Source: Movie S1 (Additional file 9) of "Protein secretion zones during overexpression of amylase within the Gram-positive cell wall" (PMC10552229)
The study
The authors use fluorescent fusions to examine how the enzyme amylase (AmyE) leaves two Bacillus species, crossing first the cell membrane and then the cell wall. SecA is the ATPase motor that drives proteins through the SecYEG membrane channel.

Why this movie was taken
It is an example of the raw data for single molecule tracking of SecA. Live B. subtilis cells, grown to the transition to stationary phase, carry SecA fused to mNeonGreen at its native gene locus. Bright spots report SecA-mNeonGreen; weak background fluorescence reveals the cells. The caption says six cells are shown, three of them in a chain. Single grey panel, 514 nm slim-field excitation, 20 ms stream acquisition, stated playback 50 frames/s. No clock or scale bar is visible. The file has 1001 frames but only about 334 distinct ones, so the real time span is unsure. The caption does not say whether these cells carry the AmyE overexpression plasmid.

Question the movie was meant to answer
Where do single SecA molecules appear in living cells, and how, if at all, do they move over time?

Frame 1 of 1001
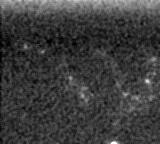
These are live *Bacillus subtilis* cells whose secretion motor, SecA, is being caught a few molecules at a time. From other work, SecA binds unfolded precursor proteins and docks on the SecYEG channel. There it uses ATP binding and hydrolysis to drive the chain across the cell membrane. The exported protein must then fold and cross the thick Gram-positive wall. SecA is not fixed in the membrane: it exchanges between cytosol, ribosomes, membrane lipids and channel. Its mobility should therefore report what it is bound to. Earlier tracking in this species assigned nearly static SecA to SecYEG and to ribosome clusters, intermediate mobility to ribosome-bound SecA, and fast motion to free SecA (PMC10930709), so a halted molecule here need not be at the membrane. Because the fusion sits at the native locus, SecA levels should be close to normal.

At this moment SecA-mNeonGreen appears as roughly ten discrete spots, some isolated and some grouped within what are probably individual cells, over very faint cell fluorescence. A sharp spot in a 20 ms exposure favours a molecule that is bound or slow, since a freely diffusing one would smear across much of a cell's width. Brighter spots could hold several SecA molecules. The cell outlines are too weak to separate membrane from cytosol or to pick out the chain, and one frame cannot show movement. Dark regions do not mean SecA is absent, because molecules may be bleached or blurred.

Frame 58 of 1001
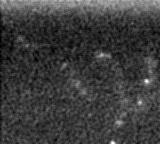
SecA is already being held for long periods at a few places in these cells, while fainter spots come and go around them. The site in the upright cell along the right side blurs, brightens and dims but is occupied throughout this first second. It is nearly twice as bright as the spots that vanish in one step elsewhere, so at least two SecA molecules probably share it. Its neighbour in the chain, lying crosswise, also keeps one spot almost in place, with a brief loss before it is occupied again. The spot at the lower edge persists too.

The far-left cell shows how such a stop can end. A spot near its inner end, closest to the central cell, stays put for about 0.8 s and is gone from one image to the next, as expected if one fluorophore bleached or one motor let go. Meanwhile a second spot settles near the middle of that cell and stays.

Elsewhere SecA seems more mobile. Patches shift along the central cell, favouring its lower half. In the long, curved cell above and to its right, a compact spot appears late and becomes a streak, suggesting movement during the exposure or two neighbouring molecules. The faint fluorescence now traces a line that is probably the three-cell chain: the upright, crosswise and lower cells.

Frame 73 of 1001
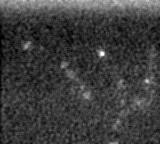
SecA in the long cell above and to the right of the central one is restless but not lost, probably several motors, or one loosely held, moving within a short stretch. The signal there is present in every image examined, wanders by about half a cell width and changes strongly in brightness, ending as the brightest spot in the field. Lower in the same curved outline, SecA holds at another place for about 0.3 s, with a shorter companion spot nearby. That outline may be one long cell or two end to end.

The central cell gains a new stop: a spot forms near its upper-left end, shifts slightly outward and settles there, while SecA in its lower half stays patchy. In the far-left cell the spot near mid-cell is not newly arrived; it dims, blurs and sharpens again at nearly the same place, which fits one site with local motion, blinking or exchange.

The right-hand site and the lower-edge spot remain occupied. Spots carry no identity, so an unbroken signal could still hide one SecA replacing another.

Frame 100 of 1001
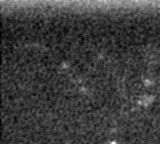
SecA makes a clear sustained stop near the upper-left end of the central cell: one spot stays there for the whole interval, about half a second, fluctuating in brightness but never leaving. A motor bound at the membrane would look like this, though SecA on a static ribosome cluster is also possible. This refines my earlier picture of shifting patches, because the rest of that cell still shows only short-lived spots near its middle and lower half.

The right-hand site also stays occupied, brightening, briefly doubling and broadening almost in place, which fits more than one SecA there. In the crosswise cell of the chain the same position keeps its spot throughout, with diffuse SecA gathering beside it.

The spot in the cell above and to the right of the central one drops from the brightest in the field to a fainter one but remains visible as it wanders. The far-left mid-cell signal weakens in single images, yet averaged over several it stays near its earlier level, so that stop has not ended. Active translocation itself is not visible.

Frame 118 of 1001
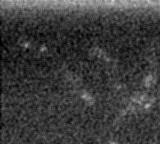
SecA's long stop at the upper-left end of the central cell ends here: the spot drops out almost at once, flickers back weakly and is gone. A motor letting go or a single fluorophore bleaching would both do this. SecA in that cell then gathers in the lower half.

In the cell above and to its right, a double spot dims, then becomes one spot as bright as any in the field and fades within a few images, leaving weak patches farther along the cell. SecA signal nevertheless stays in this stretch in every image, so the flare probably marks several molecules briefly coinciding, or one held still for an exposure, rather than a new stop. Bleaching alone cannot explain the rise.

The right-hand site flares, dims to an arc and flares again without emptying, as expected if a few SecA molecules move locally or exchange there. The far-left cell keeps its mid-cell spot and briefly shows a second near its inner end, where the first stop in that cell was lost. SecA therefore returned to that region. The lower-edge spot weakens, by bleaching, release or movement out of view.

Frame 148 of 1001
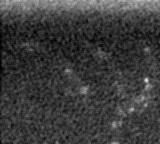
SecA moves and is then caught within the lower cell of the chain. A spot shifts about one cell width along that cell in roughly 0.2 s and then stays in place to the end of the interval, as expected for a mobile motor that binds. A second molecule stopping where the first was heading could look similar. In the crosswise cell, SecA haze sharpens into neighbouring spots at the same time.

The right-hand site continues the stop it has shown since the first image, now sharper and brighter. Fainter neighbours appear beside it and vanish, as expected if other SecA molecules visit the same region. A same-place spot could still hide exchange.

The central cell's SecA flares in its lower half, almost disappears, then returns weakly near both ends. The far-left mid-cell spot and the spot in the cell above and to the right of the central one both persist, though dim, so a faint image there does not mean release. The lower-edge spot regains its brightness before dimming again, so its earlier weakening was not complete bleaching.

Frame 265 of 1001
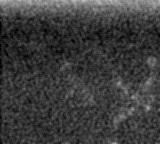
SecA's longest stop ends in steps, probably because the few motors sharing the right-hand site bleach or let go one after another. The site stays bright for more than three seconds from the start of the movie, dims, shifts briefly to one side, recovers, and then falls to about a quarter of its earlier signal. Only weak or single-image flashes follow. In the far-left cell the mid-cell spot, also held for about three seconds, ends in the same period, and a new stop there lasts only about 0.2 s.

New stops begin and end abruptly elsewhere. One spot sits in the central cell's lower half for about half a second, and later another appears near mid-cell for a similar time, each with no sign of drifting in. A spot partway along the cell above and to the right holds for just over 0.4 s. These resemble single motors binding and leaving, though bleaching can also end a stop.

Along the chain SecA alternates between haze and separate spots. Fewer spots are visible overall than at the start, probably through bleaching, yet the lower-edge site remains occupied.

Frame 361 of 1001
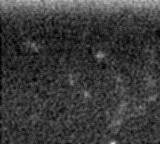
SecA's stops now shift between cells, so last interval's dimming was not simply the pool bleaching away. The far-left cell, dark in the first images, gains a spot that is then present in every image for over a second. It jitters, stretches into a pair and becomes one patch again without leaving its place, and is fainter but still localized at the end. Probably one or more motors were held there and slipped locally; two neighbouring molecules would look similar.

In the chain, SecA holds in the crosswise cell for about a second from early in the interval, and the lower cell then keeps a spot for roughly 0.6 s. Beside the old right-hand site a sharp spot switches on and off within half a second, after which SecA returns to the site itself. By the last image the chain holds mostly haze, which fits mobile SecA, though bleaching or defocus could contribute.

The cell above and to the right of the central one regains a bright spot late, and the central cell shows short stops near its middle and lower half, suggesting newly slowed molecules. The lower-edge site dips and recovers, again favouring a repeatedly occupied site or blinking over permanent loss.

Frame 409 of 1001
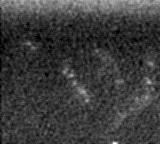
SecA now halts at many points along one cell at once, suggesting that its stopping places are spread along the cell length rather than confined to one pole. The central cell keeps one spot in its upper part for several tenths of a second while signal in its lower half comes and goes, and it ends as a beaded line of about five. Several slowed motors, at different sites, would produce this; one fast molecule would more likely smear. The recovery also argues against the cell having bleached out.

In the cell above and to its right, SecA is confined but not still. Its spot is present in every image for about a second, wandering back and forth by up to a cell width before it thins to haze. A motor diffusing slowly along the membrane or carried on a ribosome could move this way, as could two or three molecules taking turns.

The right-hand site flares several times rather than holding. In the far-left cell the old mid-cell signal fades, then SecA returns close by with a second spot nearer the outer end. The lower-edge site dims and recovers, consistent with repeated visits or blinking.

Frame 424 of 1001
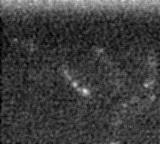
SecA in the central cell largely keeps the stopping places of its beaded line, so several motors are being held at once rather than reshuffling. The bead near mid-cell and the one in the lower half are present in every image here, while beads nearer the upper-left end flicker. Brightness shifts among them from image to image, and at the end the lower-half bead roughly doubles, giving two bright, compact spots. That rise suggests another SecA stopping beside the first; a single motor held unusually still could add brightness too.

In the far-left cell, the mid-cell signal disappears as SecA appears nearer the outer end and shifts on toward that tip over a few images. This fits a molecule moving along the cell, although a second one stopping farther out would look the same.

The right-hand site stays occupied while its spot drifts slightly along the upright cell, and the neighbouring chain loses some of its haze and spots. The lower-edge site dims, recovers and dims again, so this latest loss need not be bleaching.

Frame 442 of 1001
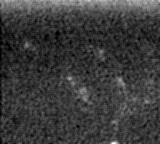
SecA's strongest halt in the central cell lasts about 0.3 s and then loses roughly half its signal between successive images, as if one of two or more motors there bleached or let go. What remains stays in the same place. The rest of the beaded line persists around it, and a further spot in the upper half starts to hold before the end, so stops in one cell begin and end independently.

SecA also settles abruptly in the lower half of the long, curved cell and stays put to the end of the interval. The place lies within that outline rather than in the chain. Its sudden onset with little drift looks like a single motor binding, though blinking back on is possible.

The far-left cell recovers a weak spot near its middle that then holds for most of the interval. The right-hand site empties while SecA appears just beside it, at the upper end of the crosswise cell, then dims. The lower-edge site recovers strongly, again showing its loss was temporary.

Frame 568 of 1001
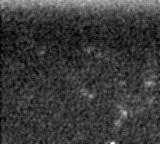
SecA in the central cell stays at one region of the lower half for most of this interval, so that part of the cell holds motors for long times even though the spot sharpens and blurs. A mid-cell bead persists beside it until it fades, and a third place nearer the lower tip becomes occupied later. The close pair at the end is therefore two neighbouring stops, not one returning molecule.

In the far-left cell SecA changes place more than once. One spot moves toward the inner end by about a quarter of the cell's length in roughly half a second, a sharp stop near the outer end lasts about 0.3 s, and later the mid-cell signal vanishes as a bright spot appears at the inner end. That spot is still there at the end; the last exchange could be a jump or a second molecule.

In the long, curved cell SecA shifts along the middle stretch, flares near the upper part, and is intermittently held at the upper-left tip. The chain, mostly hazy, gains a bright spot in its lower cell at the end. The lower-edge spot almost vanishes and recovers, and bright stops still form elsewhere, so bleaching has not exhausted the visible SecA.

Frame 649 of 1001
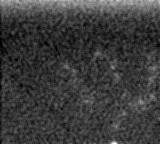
SecA is held at several places along the long, curved cell at the same time, rather than stepping along it. A sharp spot at the upper-left tip holds for about 0.6 s with hardly a gap and then reappears there, while other SecA is visible a little farther along in the same images. Later, signal shifts toward the middle and lower stretch, leaving a weak, beaded arc. Different molecules stopping independently explain this more simply than one motor releasing and rebinding.

In the central cell the earlier lower-half region dims, and SecA then flares near the lower tip as the brightest spot of that cell. The flare lasts only about 0.2 s, but a weaker spot stays in the same place, so probably one of several motors there bleached or left.

In the lower cell of the chain, a spot drifts toward the far end over about 0.3 s, as a mobile motor would. The right-hand site is occupied on and off before turning hazy, and another place farther up the upright cell holds SecA. The far-left cell fades to weak signal. The lower-edge site empties and returns bright, so its loss was not permanent.

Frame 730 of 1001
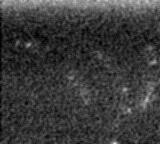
SecA along the right side goes from diffuse to held and then partly loose again, probably as mobile motors are caught and released. Haze with weak spots gives way to two bright patches in the upright cell. The upper one then dims, while a streak runs along the cell where the lower one was. The streak could be SecA diffusing during the exposure, or several molecules in a row. A compact spot also holds at the lower end of the long, curved cell for about 0.4 s, then shifts a little way up it.

In the upper part of that curved cell SecA is confined for about a second: its spot is present in every image and slides back and forth by about half a cell width, then fades and briefly brightens. Slow movement along the membrane or with a ribosome would fit.

In the central cell, one spot stays intermittently at the lower tip while weaker SecA shifts about in the upper half, so both ends host stops but of different steadiness. The far-left cell has a weak spot near its outer end for much of the interval, then gains a much brighter one near mid-cell at the very end, so its visible SecA was not exhausted by bleaching.

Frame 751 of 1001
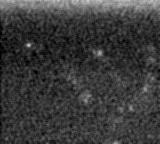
SecA is firmly held in the far-left cell, while in the long, curved cell it visibly moves. The bright far-left spot stays at one place in every image, flickering only slightly, as the weaker spot near the outer end drops out. It is brighter than a typical single-step spot, so it may be more than one motor, held at the membrane or on a static ribosome cluster.

In the lower stretch of the curved cell, a compact spot travels about one cell width over roughly 0.3 s, pauses for a few images, and gives way to haze. Its positions form a nearly continuous path, which favours one mobile SecA slowing and then leaving over different molecules stopping in turn. The speed fits diffusion; nothing here shows directed transport.

Along the right-hand chain SecA alternates between haze spread through the cells and single sharp spots, as expected if mobile molecules pause briefly. In the central cell the lower-tip spot persists on and off while weaker signal in the upper half drifts toward mid-cell. The cell above and to its right regains SecA in its upper part, where it brightens toward the end.

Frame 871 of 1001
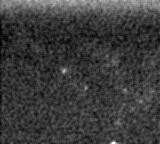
SecA's bright stop in the far-left cell ends in a single step after about a second in all. Weaker signal lingers near the same place for a further half second. Loss of one of two or more motors, by bleaching or release, fits this better than one motor coming loose and running along the cell. SecA then appears near the outer end of that cell for about 0.2 s and recurs faintly there.

In the central cell a mid-cell spot switches on, holds for about half a second and switches off within one image, and the long-used lower-tip site empties soon before it. SecA then recurs near the upper-left end, returns to the lower tip, and finally shows a sharp spot in the lower half together with one shifting toward the upper-left end.

In the cell above and to its right SecA stays active, flaring in the upper part, swinging down and back along the middle, then wandering for more than half a second before heading downward again. In the chain, the lower cell holds a spot that is replaced by one nearer its far end, and the crosswise cell holds another for about 0.4 s. The lower-edge site vanishes, then recovers, so visible SecA is sparser but not exhausted.

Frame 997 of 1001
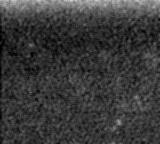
SecA is caught in mid-movement in the long, curved cell, the clearest such sequence so far. A spot that had been drifting down from the upper part reaches the bend, sharpens abruptly and then stays at that one place in every image for about a second. It ends in a single step. A mobile motor binding and later letting go, or bleaching, would look like this; the single-step loss suggests one fluorophore. While it holds, another spot flares near the upper-left end and is soon gone, and SecA farther down moves only slowly, so motors in one cell behave independently.

In the central cell SecA settles at the upper-left end for a while, returns there later, and then holds for about 0.3 s a third of the way along before recurring close by. The far-left cell is not empty: spots hold near its middle and near its inner end at the same time, at places used before.

The chain shows mainly haze until a spot forms in the lower cell and persists there. Fewer spots are visible than earlier, probably because bleaching is thinning the pool, but a stop this late can still be long. The lower-edge site fades and has barely recovered by the end; bleaching, release or defocus could explain this.

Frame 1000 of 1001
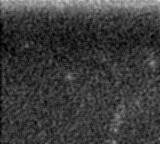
SecA is still catching and letting go from one image to the next as the movie ends. In the central cell a spot with a short tail sharpens about a third of the way along from the upper-left end and stays there in the last image. Weak signal had been recurring at that place, so this is probably a motor held more tightly, or a further one stopping, rather than a wholly new site.

In the lower cell of the chain the opposite happens: the spot that had persisted there brightens and elongates in place, then SecA spreads into a patchy streak along the cell, probably as motors loosen or several move at once. Along the right side, haze gives way to a compact spot. The far-left spot vanishes and returns slightly displaced. The lower-edge site brightens again, so its weak recovery in my last note was not a lasting loss.

Overall, SecA alternates between halts lasting from a few hundredths of a second to several seconds and confined or freer movement along the cells. Engagement with SecYEG itself is not visible.

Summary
From other work, SecA binds precursor proteins and uses ATP to push them through SecYEG, while exchanging between cytosol, ribosomes and membrane. Here SecA-mNeonGreen alternated between compact halts and movement or haze. The run lasts about 20 s at stated playback; all 501 images examined, every second frame, were different, so the file does not reduce to about 334 distinct ones. The cells did not drift.

At frame 1, SecA already formed about ten spots. The right-hand site held SecA in nearly every image to about 170, then lost it in steps by about 210; a far-left site held from about 33 to 190. In the central cell, a beaded line formed by 409, and its two main beads persisted while one brightened (424) and then lost half its signal (about 439). The far-left cell held a bright stop from 725 to 771. In the long, curved cell a spot moved about one cell width (730-743), and another drifted to the bend and stayed there from 877 to 925. Cell fluorescence above background fell about 40% and spots per image roughly halved, probably through bleaching, yet new halts formed to the end.

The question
The movie answers where, and partly how. SecA appears at many places along the cells, not only at poles. Within single cells it is halted at some places while moving at others, and some spots pass from movement to halt (863-877). Halts last from single images to about a second, and over three seconds at sites probably shared by several molecules. Many end in one step, which bleaching or release would both produce, so visible halts only give a lower limit on binding. Blinking, exchange and defocus remain alternatives. The averaged outlines show the cells, but not whether a spot lies at the membrane, and translocation is not visible. In earlier *B. subtilis* tracking, confined SecA lay at the cell periphery but also at poles and mid-cell with ribosomes (PMC10930709), so halts here cannot all be assigned to SecYEG. Diffusion constants would need a pixel size.

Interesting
1. SecA returns to particular regions: the far-left cell's middle and inner end, the central cell's lower half, and the right-hand site are each used repeatedly. These could be clusters of SecYEG, anionic lipid or ribosomes. Longer imaging elsewhere found SecA foci lasting 3-12 s with no fixed address (PMC4918944), so the preference may not last. Confidence is moderate for recurrence, low for cause. Test: map SecA stops against labelled SecY and ribosomes, comparing with randomised positions.

2. Single-step halts of about 0.4-1 s (central 227-251 and 753-779, curved 877-925) could be one motor working at a channel, waiting on lipid, or riding a static ribosome. Confidence is low. Test: measure dwell times at several laser intensities to remove bleaching, with a translocation-stalling substrate and with transcription blocked. Azide alone may not discriminate, since it hardly changed SecA diffusion in *E. coli* (PMC7809386).

3. SecA in the curved cell wandered within about a cell width for a second (349-403, 657-705) before some spots locked in place (877). This could be slow diffusion along the membrane toward a channel, as proposed in *E. coli* (PMC7809386), movement with a ribosome, or several molecules taking turns. Confidence is moderate for confined movement, low for cause. Test: sparser labelling with a membrane marker, counting molecules by stepwise bleaching.

